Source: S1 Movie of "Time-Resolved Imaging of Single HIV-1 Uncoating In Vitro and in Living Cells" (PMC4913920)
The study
The authors label single HIV-1 particles with a fluorescent, oligomeric form of cyclophilin A (CypA-DsRed), a host protein that binds the viral capsid protein, and test whether it can be used to follow the capsid in vitro and in living cells.

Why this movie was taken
It is an in vitro test of the label, with no cells in view. HIV-1 pseudoviruses made in HEK293T/17 cells are stuck to a glass coverslip and their membrane is permeabilized (with saponin according to the caption; related experiments in the paper use Triton X-100). Cyclosporine A (CsA), a drug that binds cyclophilin A, is then added; the moment of addition is not stated. Green is integrase-superfolder GFP (IN-sfGFP), marking the viral nucleoprotein complex; red is CypA-DsRed; yellow or orange is overlap of the two. Single panel, confocal microscopy. The printed clock runs from 0.0 to 3.7 min. Scale bar 5 µm.

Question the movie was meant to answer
What happens, if anything, to the red and green signals of individual permeabilized particles when CsA is added, and over what time?

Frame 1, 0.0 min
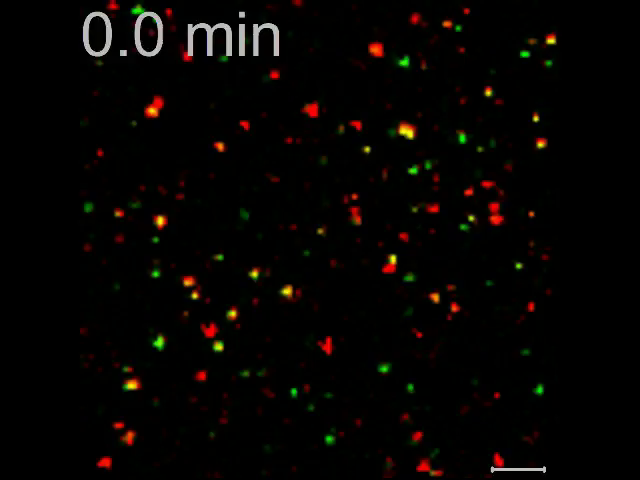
Each HIV-1 particle carries a capsid, a cone-shaped shell of roughly 1,500 CA proteins, enclosing the viral RNA and its enzymes, including the integrase tagged here with sfGFP. Host cyclophilin A normally binds an exposed loop on CA, and each single contact is weak. DsRed assembles into tetramers, so CypA-DsRed can grip several CA subunits at once and should stay on the lattice even after saponin opens the membrane and lets free protein escape. CsA occupies the CypA pocket that holds the CA loop, so adding it asks whether this multivalent grip can be broken, and whether integrase stays behind if it is.

At the start, many immobilized particles hold both CypA-DsRed and integrase, seen as overlapping or closely touching spots; roughly six in ten integrase spots have CypA-DsRed beside them. Others show only one marker. The CypA-DsRed-only spots are probably capsids with little tagged integrase, or vesicles or immature particles; integrase-only spots may have packaged little CypA-DsRed or already lost it along with their capsid. The dark surroundings say little about released label, because the display cuts faint signal to zero. Bound CypA-DsRed would explain its presence in the particles, but so would enclosure by intact membranes, and this frame cannot tell whether saponin or CsA is present yet. Capsids are smaller than the optical resolution, so shell integrity must be inferred from the marker.

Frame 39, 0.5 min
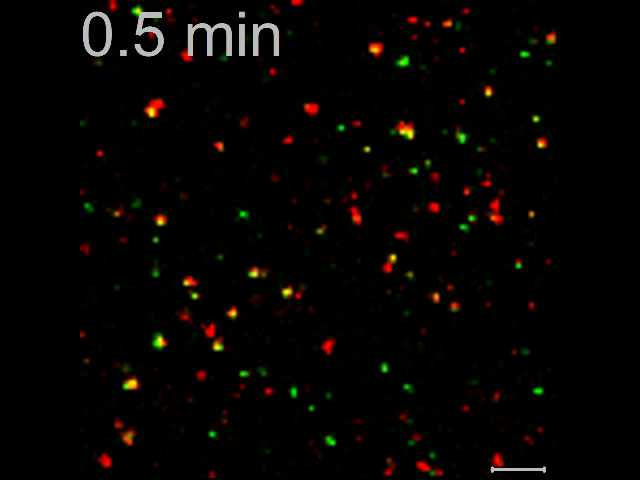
The particles keep both markers through the first half minute, so no general release of CypA-DsRed has begun. Nearly all the brighter particles still carry it at the same sites, and most double-labelled ones still pair it with integrase. A few look richer in one marker than before, but their balance swings back and forth, and faint spots come and go. With so few fluorophores per particle, this is within the noise and does not show capsids losing CypA.

This stretch is best taken as a baseline, because neither saponin nor CsA has been marked as added. CypA-DsRed enclosed by an intact envelope would persist whether or not it gripped the capsid, so the hold is not yet a test of binding. A single CypA–CA contact is known to be short-lived, with CypA leaving opened capsids at about 1.5 per second or faster (PMC6039174), so multivalent retention will matter once the membranes open.

Total CypA-DsRed signal slips by about 12% over this half minute while integrase signal holds steady. Slow DsRed bleaching is a likely reason, and this drift sets the rate that any later loss has to exceed.

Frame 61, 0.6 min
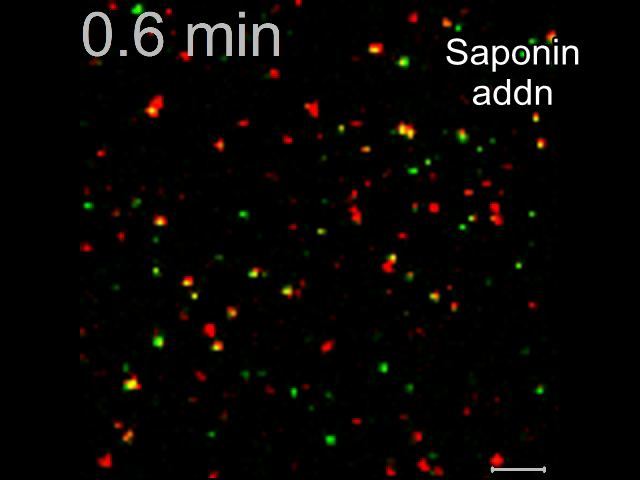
The particles are at the end of their untreated baseline, and saponin is being added: the label "Saponin addn" appears over the 0.6 min image, which was already on display before it. This view therefore probably shows the particles with their envelopes still intact, so CypA-DsRed held until now need not have been gripping the capsid.

Saponin is known to complex with cholesterol, which is abundant in the HIV-1 envelope, and to open pores wide enough for proteins to pass. In earlier single-particle work it emptied most pseudoviruses of free fluorescent content in one step lasting under about 5 s (PMC3739801). CypA-DsRed not bound to CA, and any integrase outside the capsid, should then leak away, while lattice-bound CypA-DsRed stays.

No loss beyond the baseline drift is visible. Most bright particles keep both markers, total CypA-DsRed and integrase signals are almost unchanged from 0.5 min, and the few whose balance shifts are matched by others shifting the opposite way. This says nothing yet about pore formation, and CsA's effect remains untested.

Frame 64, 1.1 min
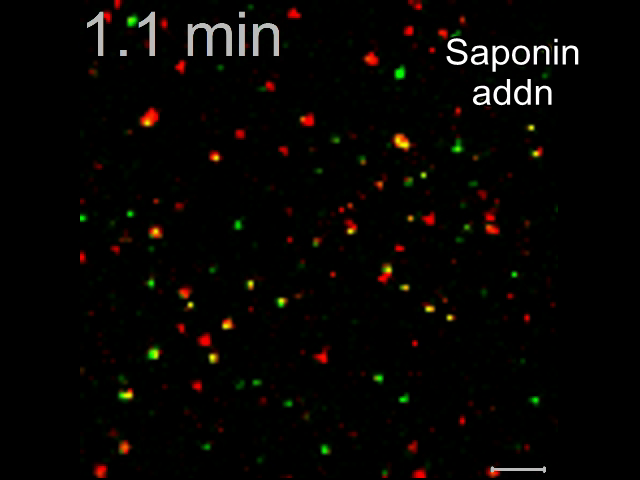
Most particles keep CypA-DsRed in the first view after saponin addition, at most about half a minute later, so there is no sudden mass release. Total CypA-DsRed signal is within a few percent of its value at 0.6 min, nearly all the bright particles still carry it, and many still pair it with integrase. If pores have opened, this fits CypA-DsRed bound to the CA lattice through several arms, but the membranes' state is not reported here. It also shows that adding fluid does not by itself wash the marker off.

A minority do differ: a few double-labelled particles now show integrase with little or no CypA-DsRed, and some faint CypA-DsRed-only spots have dimmed or vanished. That could be unbound CypA-DsRed leaking out, or a leaky capsid lattice letting go. However, other particles gained CypA-DsRed or integrase signal, and one bright particle lost most of its integrase signal while keeping CypA-DsRed, so flicker is not excluded. The whole field also shifted together by about 1 µm, so the particles remain attached, but a slight focus change could alter individual spots. CsA has not yet been marked, so its effect is still untested.

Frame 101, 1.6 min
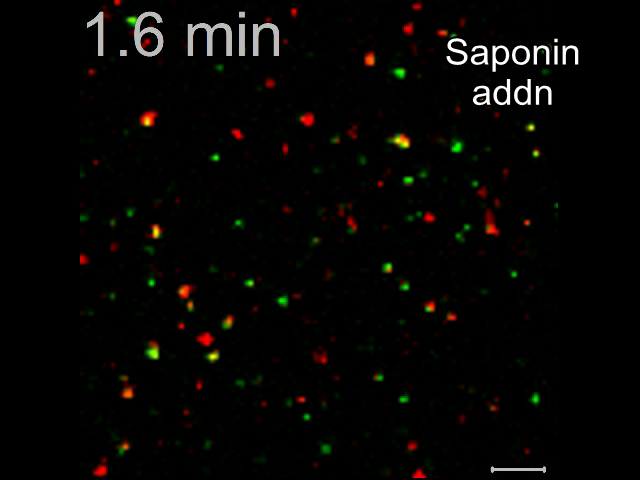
CypA-DsRed is now leaving the particles broadly and gradually, within a minute of saponin addition, while integrase mostly stays. Since 1.1 min total CypA-DsRed signal has fallen by about 30% and integrase by about 8%, a loss of roughly a tenth per image against about 3% in the baseline. Dim carriers fade most: many dim CypA-DsRed-only spots have vanished, and a few double-labelled particles have become integrase-only or nearly so, some from 1.2 to 1.4 min onward. The brightest particles still hold CypA-DsRed, but many are dimmer, losing about a quarter on average.

The likely sources are CypA-DsRed held only by the membrane, tetramers gripping by few arms that dissociate once free protein can wash away, and leaky capsids shedding CA. Most particles opened by a different pore-former had leaky capsids, and about a fifth of the capsids that opened later did so with a half-life under a minute (PMC6039174). The movie does not separate these sources.

The pool that remains is consistent with multivalent binding to a CA lattice, though some particles may remain unopened. The preferential loss argues against detachment or defocus alone, but DsRed bleaching probably contributes a part. Individual cases need caution: one particle lost CypA-DsRed, regained it, then lost it again. CsA is still unmarked, so this loss should not be credited to it.

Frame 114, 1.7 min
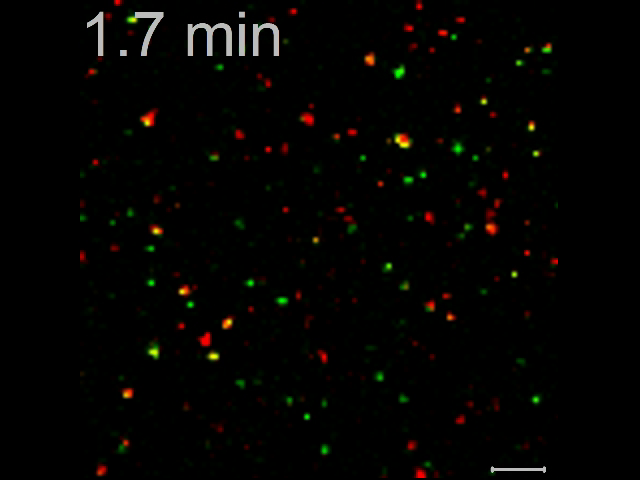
The particles lose CypA-DsRed little further over this short step, and most bright ones still hold some, at most about a minute after saponin. Total CypA-DsRed and integrase signals both slip by about 7 to 8%, so this step shows no selective release. Changes run both ways: one small double-labelled particle is now integrase-only and a few faint CypA-DsRed spots are gone, but several dim CypA-DsRed spots brighten or appear, and some integrase-dominated particles regain CypA-DsRed. Released protein is unlikely to refill particles in this pattern; flicker or a small focus change is likelier. The earlier fall across the whole population remains, because the gains recover only a small part of it.

About two thirds of the CypA-DsRed present just after saponin addition is still on the particles. This retained fraction is compatible with DsRed tetramers gripping the CA lattice, or with unopened envelopes. CsA is still unmarked, so its effect remains untested, and this view serves as the last one before it.

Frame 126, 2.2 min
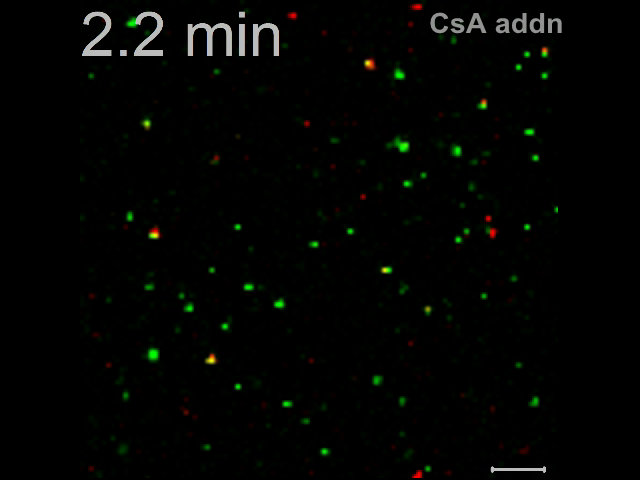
CsA now strips CypA-DsRed from most particles while their integrase stays. The CsA label fades in as the image changes from 1.7 to 2.2 min, so the drug went in somewhere in that half-minute gap without images. Across it, about four in five double-labelled particles lose more than 70% of their CypA-DsRed, including some of the brightest, whereas their integrase signal changes by only about 5%. CypA-DsRed-only spots fare the same, keeping roughly a tenth of their signal. The course of release is unresolved.

CsA probably fills each CypA pocket as it briefly lets go of its CA loop. Blocked arms cannot rebind, so the whole tetramer escapes. Preferential loss argues against detachment or defocus, and its abruptness against bleaching; the saponin addition, a similar pause for fluid, caused no such drop. Late saponin leakage could contribute. The loss also suggests many CypA-DsRed-only spots contained CA lattice with little tagged integrase, rather than being empty vesicles.

A minority keep CypA-DsRed. CsA crosses membranes, but unopened envelopes could trap even displaced protein: in cells, CsA does not release this marker from intact virions (PMC7693591). Incomplete displacement or aggregated protein is another possibility. Retained integrase shows the core contents remain, but not whether the capsid shell does.

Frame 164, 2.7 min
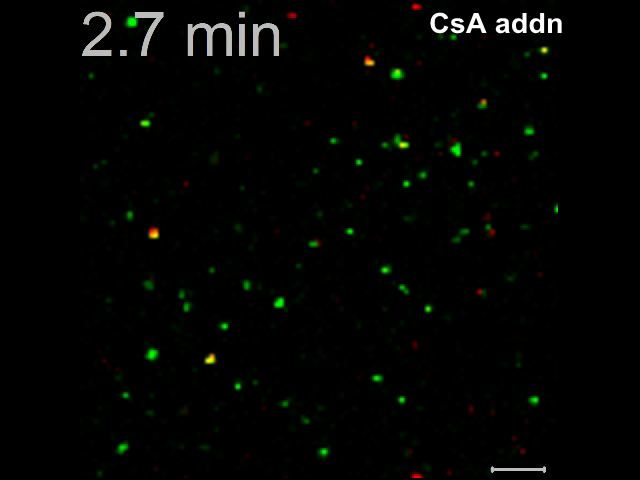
CsA-driven release has slowed to a shallow tail, with little CypA-DsRed left to lose and integrase unchanged. Two weakly double-labelled particles become nearly integrase-only by 2.3 min, and several dim CypA-DsRed-only spots fade. Other changes look like flicker: one particle gains CypA-DsRed at 2.3 min and loses it again, another swings up and then down by 2.7 min, and one in a cluster gains some. This fits most accessible tetramers having already gone, with perhaps a few stragglers whose arms were blocked later or whose envelopes opened late. Continued leakage or bleaching could add to it.

A small set of bright double-labelled particles still holds CypA-DsRed, with no steady decline since 2.2 min. Trapping behind unopened envelopes is one reason, incompletely displaced or aggregated protein another; nothing here reports which. Brief gains elsewhere are unlikely to be rebinding while CsA occupies the pockets.

Integrase spots persist in similar number and their total signal is the same as at 2.2 min, although single spots dim or brighten, so this half minute shows no net loss of cores.

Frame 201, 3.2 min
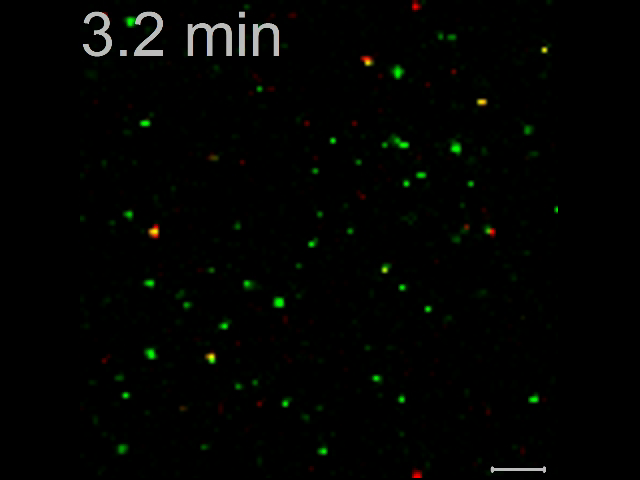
Displacement of CypA-DsRed by CsA has nearly run its course, leaving integrase-dominated particles and a small resistant set. The changes now run both ways. One particle in a cluster loses the CypA-DsRed it had shown at 2.7 min, and one faint CypA-DsRed carrier disappears, but one integrase particle shows CypA-DsRed, loses it, then shows some again. That is flicker, or perhaps drifting debris, rather than rebinding.

The brightest double-labelled particles still hold CypA-DsRed at least a minute after CsA was added. If CsA had simply been slow to occupy the last pockets, they should keep dimming, but they do not clearly do so. A protected or aggregated pool is therefore likelier. Unopened envelopes would protect it, but they may not be the whole reason: in the companion experiment with Triton X-100, which should open membranes more thoroughly, a bright set also keeps CypA-DsRed for more than ten minutes after CsA is marked. Saponin itself opened all pseudoviruses in earlier work (PMC3739801). Persistence here also argues against bleaching as the main cause of the earlier loss.

Most integrase spots remain at their sites, though a few dim. CsA thus removes the label without a comparable loss of integrase, but whether the CA shell itself survives cannot be read from these markers.

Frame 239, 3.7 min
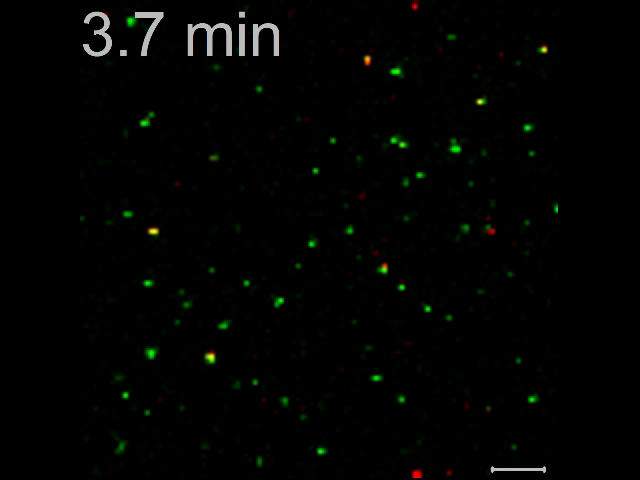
The particles have settled into their end state under CsA: most keep integrase with little CypA-DsRed, and a small set resists. No further wave of release occurs in this last half minute. The two brightest double-labelled particles look poorer in CypA-DsRed at 3.7 min, but both had swung before, so this drop is not yet a release. Another seems to gain CypA-DsRed beside its integrase, again within flicker. The resistant pool therefore still fits trapping or aggregation better than slow unbinding, though a gradual decline cannot be excluded.

Integrase spots dim in some places and brighten in others. Their number holds at about 50 while their total signal slips by about a tenth, so slow bleaching or a small focus change is likelier than loss of whole nucleoprotein complexes. The main event thus remains the drop in CypA-DsRed around CsA addition, while most of these complexes stay put. CypA pocket blockade is the likely cause, but losing this marker need not mean uncoating: CsA could unload an intact capsid, and integrase could remain without one. A direct CA stain would distinguish these.

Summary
CypA-DsRed tetramers bind several CA subunits of the HIV-1 capsid lattice at once, so rebinding arms can hold a complex whose single contacts are weak. From 0.0 to 0.6 min the particles are presumably still enclosed, and many carry CypA-DsRed with or without integrase; total CypA-DsRed drifts down by about an eighth. Saponin goes in between the 0.6 and 1.1 min images, with no immediate mass loss. From 1.1 to 1.7 min CypA-DsRed then falls by about a third while integrase falls by about 15%. The loss is graded in many particles and complete in a few. This is probably leakage of unbound or weakly held protein and loss from unstable capsids, on top of bleaching and flicker. CsA goes in between 1.7 and 2.2 min. Across that unimaged gap about four in five double-labelled particles lose more than 70% of their CypA-DsRed while their integrase stays, probably because CsA occupies the CypA pockets and prevents rebinding. Only a shallow tail follows. By 3.7 min the particles are mostly integrase-only, with a small set still double-labelled. The fate of the CA shell was not visible.

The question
CsA removes CypA-DsRed from most particles within at most about half a minute, whereas integrase-sfGFP mostly remains in place to the end: about 85 to 90% of its sites persist, somewhat dimmer. The 1.7 and 2.2 min frames bracket the main loss, and 2.7 to 3.7 min show the end state. The answer is clear for direction and selectivity, but only partial for timing and cause: the gap hides the release kinetics and the exact moment of addition, and there is no vehicle control in this field. Two comparisons help. The pause for saponin addition caused no comparable drop, so fluid exchange alone is unlikely. In the companion movie of Triton-opened particles without CsA, CypA-DsRed fades over many minutes, so spontaneous loss is far slower, although continued saponin leakage could still contribute. About a third of the CypA-DsRed had already gone between 1.1 and 1.7 min, before CsA. Losing the label here does not by itself demonstrate capsid disassembly.

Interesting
1. A few bright double-labelled particles become integrase-only after saponin but before CsA, and remain so at 3.7 min. They may have had unstable or defective capsids, or only unbound CypA-DsRed. Leaky and short-lived capsids are common in particles opened by another pore-former (PMC6039174). Confidence is moderate. Test with CA immunostaining and with capsid-stability mutants.

2. A few particles with integrase, and a few without, keep CypA-DsRed for more than a minute in CsA, without steady dimming. Unopened envelopes are possible, since intact virions keep this marker in CsA (PMC7693591), but the companion Triton experiment also leaves a resistant set, so aggregated or otherwise protected protein is at least as likely. Confidence is low. Test with an envelope-permeability marker, more saponin, longer imaging, and a CypA mutant that cannot bind CA.

3. Many bright CypA-DsRed-only spots survive saponin but vanish around CsA addition. They may contain CA lattice with little tagged integrase, so integrase would undercount capsids. Confidence is moderate, because late leakage could look alike. Test by staining the same spots for CA and viral RNA, with a vehicle control.

